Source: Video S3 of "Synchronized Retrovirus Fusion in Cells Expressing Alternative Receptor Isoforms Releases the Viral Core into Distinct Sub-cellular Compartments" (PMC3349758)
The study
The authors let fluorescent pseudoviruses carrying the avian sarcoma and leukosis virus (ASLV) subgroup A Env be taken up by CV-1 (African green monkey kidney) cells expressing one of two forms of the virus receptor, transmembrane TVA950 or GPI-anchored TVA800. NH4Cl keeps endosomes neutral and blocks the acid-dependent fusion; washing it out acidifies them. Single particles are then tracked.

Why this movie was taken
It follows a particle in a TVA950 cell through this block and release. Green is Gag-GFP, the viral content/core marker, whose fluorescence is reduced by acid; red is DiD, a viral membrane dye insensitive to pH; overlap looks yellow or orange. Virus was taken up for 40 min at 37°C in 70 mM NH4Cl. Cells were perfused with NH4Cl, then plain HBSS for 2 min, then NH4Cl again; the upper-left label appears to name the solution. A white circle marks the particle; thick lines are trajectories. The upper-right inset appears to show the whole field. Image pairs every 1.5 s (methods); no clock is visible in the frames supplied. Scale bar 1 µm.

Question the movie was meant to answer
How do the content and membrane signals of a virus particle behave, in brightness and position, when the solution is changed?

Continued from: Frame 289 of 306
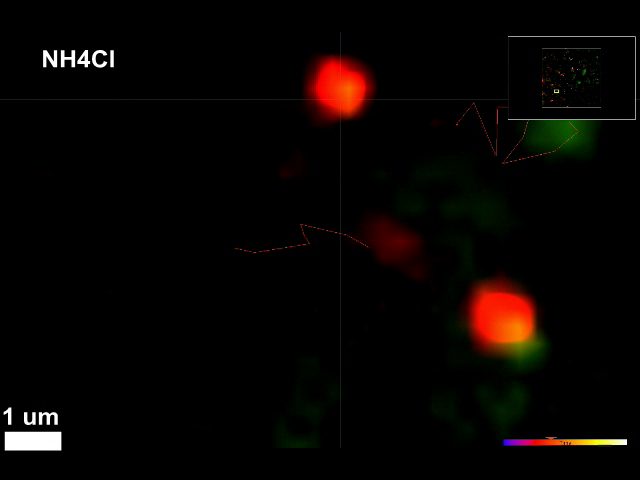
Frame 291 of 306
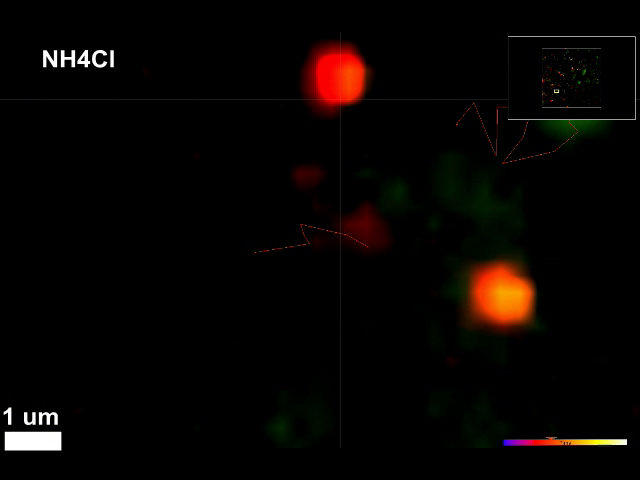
The neighbouring endosome shows its core and membrane labels travelling together, while the original endosome still lacks visible Gag-GFP under NH4Cl. Only one new time point appears here, at frame 291. As the neighbour slows to a step of roughly 0.4 µm, its trailing Gag-GFP fringe merges into the DiD spot, which now has strong overlap. An offset that grows in a long step and closes in a shorter one again fits motion between paired exposures, so this virus probably retains its core. Its total Gag-GFP also rises by about half, more than realignment alone would give. Better focus is the likeliest cause, because a quenched core in the companion recording recovers at the return of NH4Cl, and that change is now well past.

The original endosome reverses by about half a micrometre away from the diffuse patch and becomes less elongated, so its stretched form was transient. Its dim DiD here adds little to the case for core loss. The probable released core slips mostly behind the inset, so its apparent fading says nothing about pH or integrity.

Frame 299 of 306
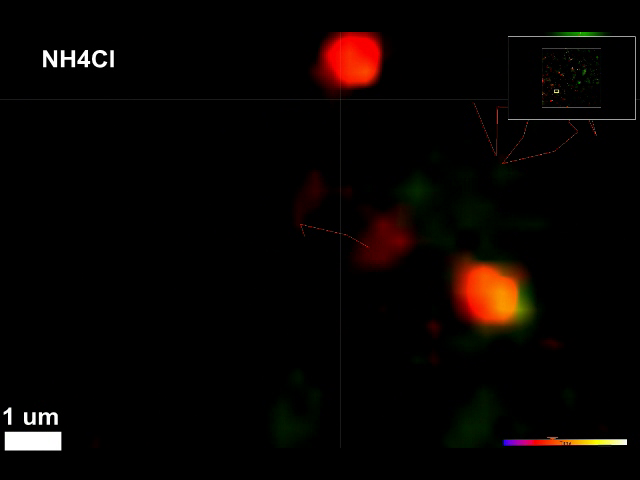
The probable released core remains intact and keeps moving independently of its former endosome. Gag-GFP re-emerges by frame 294 bright, compact and without DiD, so the inset, not acid or disassembly, had hidden it. It is hidden again by frame 296, and at frame 299 a bright Gag-GFP edge shows beyond the inset, almost 2 µm away. If this is the same core, it left in large steps, by transport or diffusion.

The original endosome retreats about 0.7 µm from the diffuse patch, stretching and briefly showing two lobes, then returns roughly 1 µm toward it, still without clear Gag-GFP. Its mobility suggests motor-driven shuttling continues; the lobes could be tubulation or overlap with the faint DiD spot beside it. Its total DiD recovers by frame 299, so the continued absence of Gag-GFP under NH4Cl again favours core loss.

The neighbouring endosome stays nearly still with strong label overlap, then regains a trailing Gag-GFP fringe as it steps toward the original, again fitting exposure lag rather than release.

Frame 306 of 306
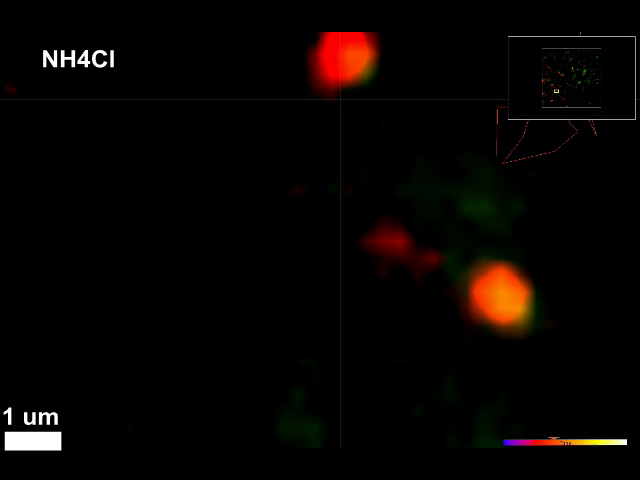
The movie ends with the original endosome still lacking a clear core signal under NH4Cl, while its neighbour retains core and membrane labels together. The original endosome shifts about half a micrometre toward the neighbour, then partly back. Through frame 305 its DiD is compact and as bright as it was under HBSS, yet Gag-GFP appears only as a trace at the patch-facing edge and is gone by frame 306. This well-focused view strengthens core loss over quenching. Its final stretched, two-lobed DiD could be tubulation, fission or two overlapping structures.

The neighbour barely moves and its trailing Gag-GFP fringe mostly merges with DiD, again fitting exposure lag. The larger DiD structure's renewed fringe resembles its earlier fluctuations.

The probable released core is last suggested by the edge beyond the inset, absent at frame 306, so its fate is unseen. Overall, dimming under HBSS followed by lasting separation of Gag-GFP from DiD, and by Gag-GFP brightening before NH4Cl returned, best fits acid-triggered fusion and core release into the cytosol, although gaps leave the core's identity inferred.

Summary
Retroviral Env, primed by its receptor, fuses the viral and endosomal membranes when the lumen turns acidic; NH4Cl blocks this by taking up protons. Times are estimates: each image is held for about 2.5 frames, so at 1.5 s per image one frame is 0.6 s and labelled HBSS lasts about 95 s. If HBSS really lasted 2 min, times are a quarter longer.

Under NH4Cl (frames 1–91, about 55 s), Gag-GFP dipped several times but recovered fully, and its endosome carried both labels together, shuttling over 1–3 µm, probably along microtubules. After the switch to HBSS (label at frame 92, probably a few seconds late), Gag-GFP stayed low from frame 109 while DiD persisted, very probably because protons reached the core. At frame 174, about 50 s into HBSS, Gag-GFP appeared apart from DiD, as expected if a pore opened to the cytosol and released the core. It partly rejoined, then separated by up to about 3.5 µm by frame 237 and brightened two- to threefold, while DiD stayed with the endosome.

NH4Cl returned at frame 252. No clear Gag-GFP recovered in the original endosome, whereas a neighbour carried both labels. The probable core, no brighter than before, was last suggested at frames 299–305.

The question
The movie largely answers it for one particle. Under NH4Cl, content and membrane signals are bright and move together (frames 1–84). In HBSS, Gag-GFP dims at the same place while DiD persists (frames 109–169), then reappears apart from DiD (frames 174–183, 216) and brightens while HBSS is still on (frames 227–237, 247). Returning NH4Cl neither brightens this spot further nor restores Gag-GFP to the original endosome (frames 254–306), even when that endosome's DiD is as strong as before (frames 274–277, 301–305). In companion recordings, a non-fusing virus recovers Gag-GFP in place at the return of NH4Cl, and in a TVA800 cell the parted Gag-GFP stays dim until then. The behaviour here therefore best fits acid-triggered fusion releasing the core into the cytosol. The bright spot was lost or hidden several times, so its identity is inferred, and one particle cannot exclude separation of unequally labelled virions.

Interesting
1. Gag-GFP separated roughly 50–60 s after washout began. The delay could combine acidification, Env refolding and pore enlargement. I am moderately confident in the delay but not its cause. Pairing the core with a small, freely diffusing content marker and an endosomal pH sensor would time pore opening, enlargement and acidification separately.

2. The parted Gag-GFP brightened gradually before NH4Cl returned. It could be tracking the cytosol, which in related work recovers from its acid load within about 2 min by Na+/H+ exchange (PMC3739801), or coming into focus. Confidence is moderate. Measuring cytosolic pH in the same cell, with Na+/H+ exchange inhibited, would separate these.

3. The endosome shuttled, nearly stopped at about frames 96–236, then moved again still under HBSS, and the probable core moved in large, reversing steps over several micrometres. Acidification or fusion might alter motor attachment, and the core could be diffusing between obstacles or recruiting motors. Confidence is low, given chance pauses and tracking jumps. Faster three-dimensional imaging with labelled microtubules, nocodazole or dynein inhibition, and fusion-defective Env as a control would distinguish these.

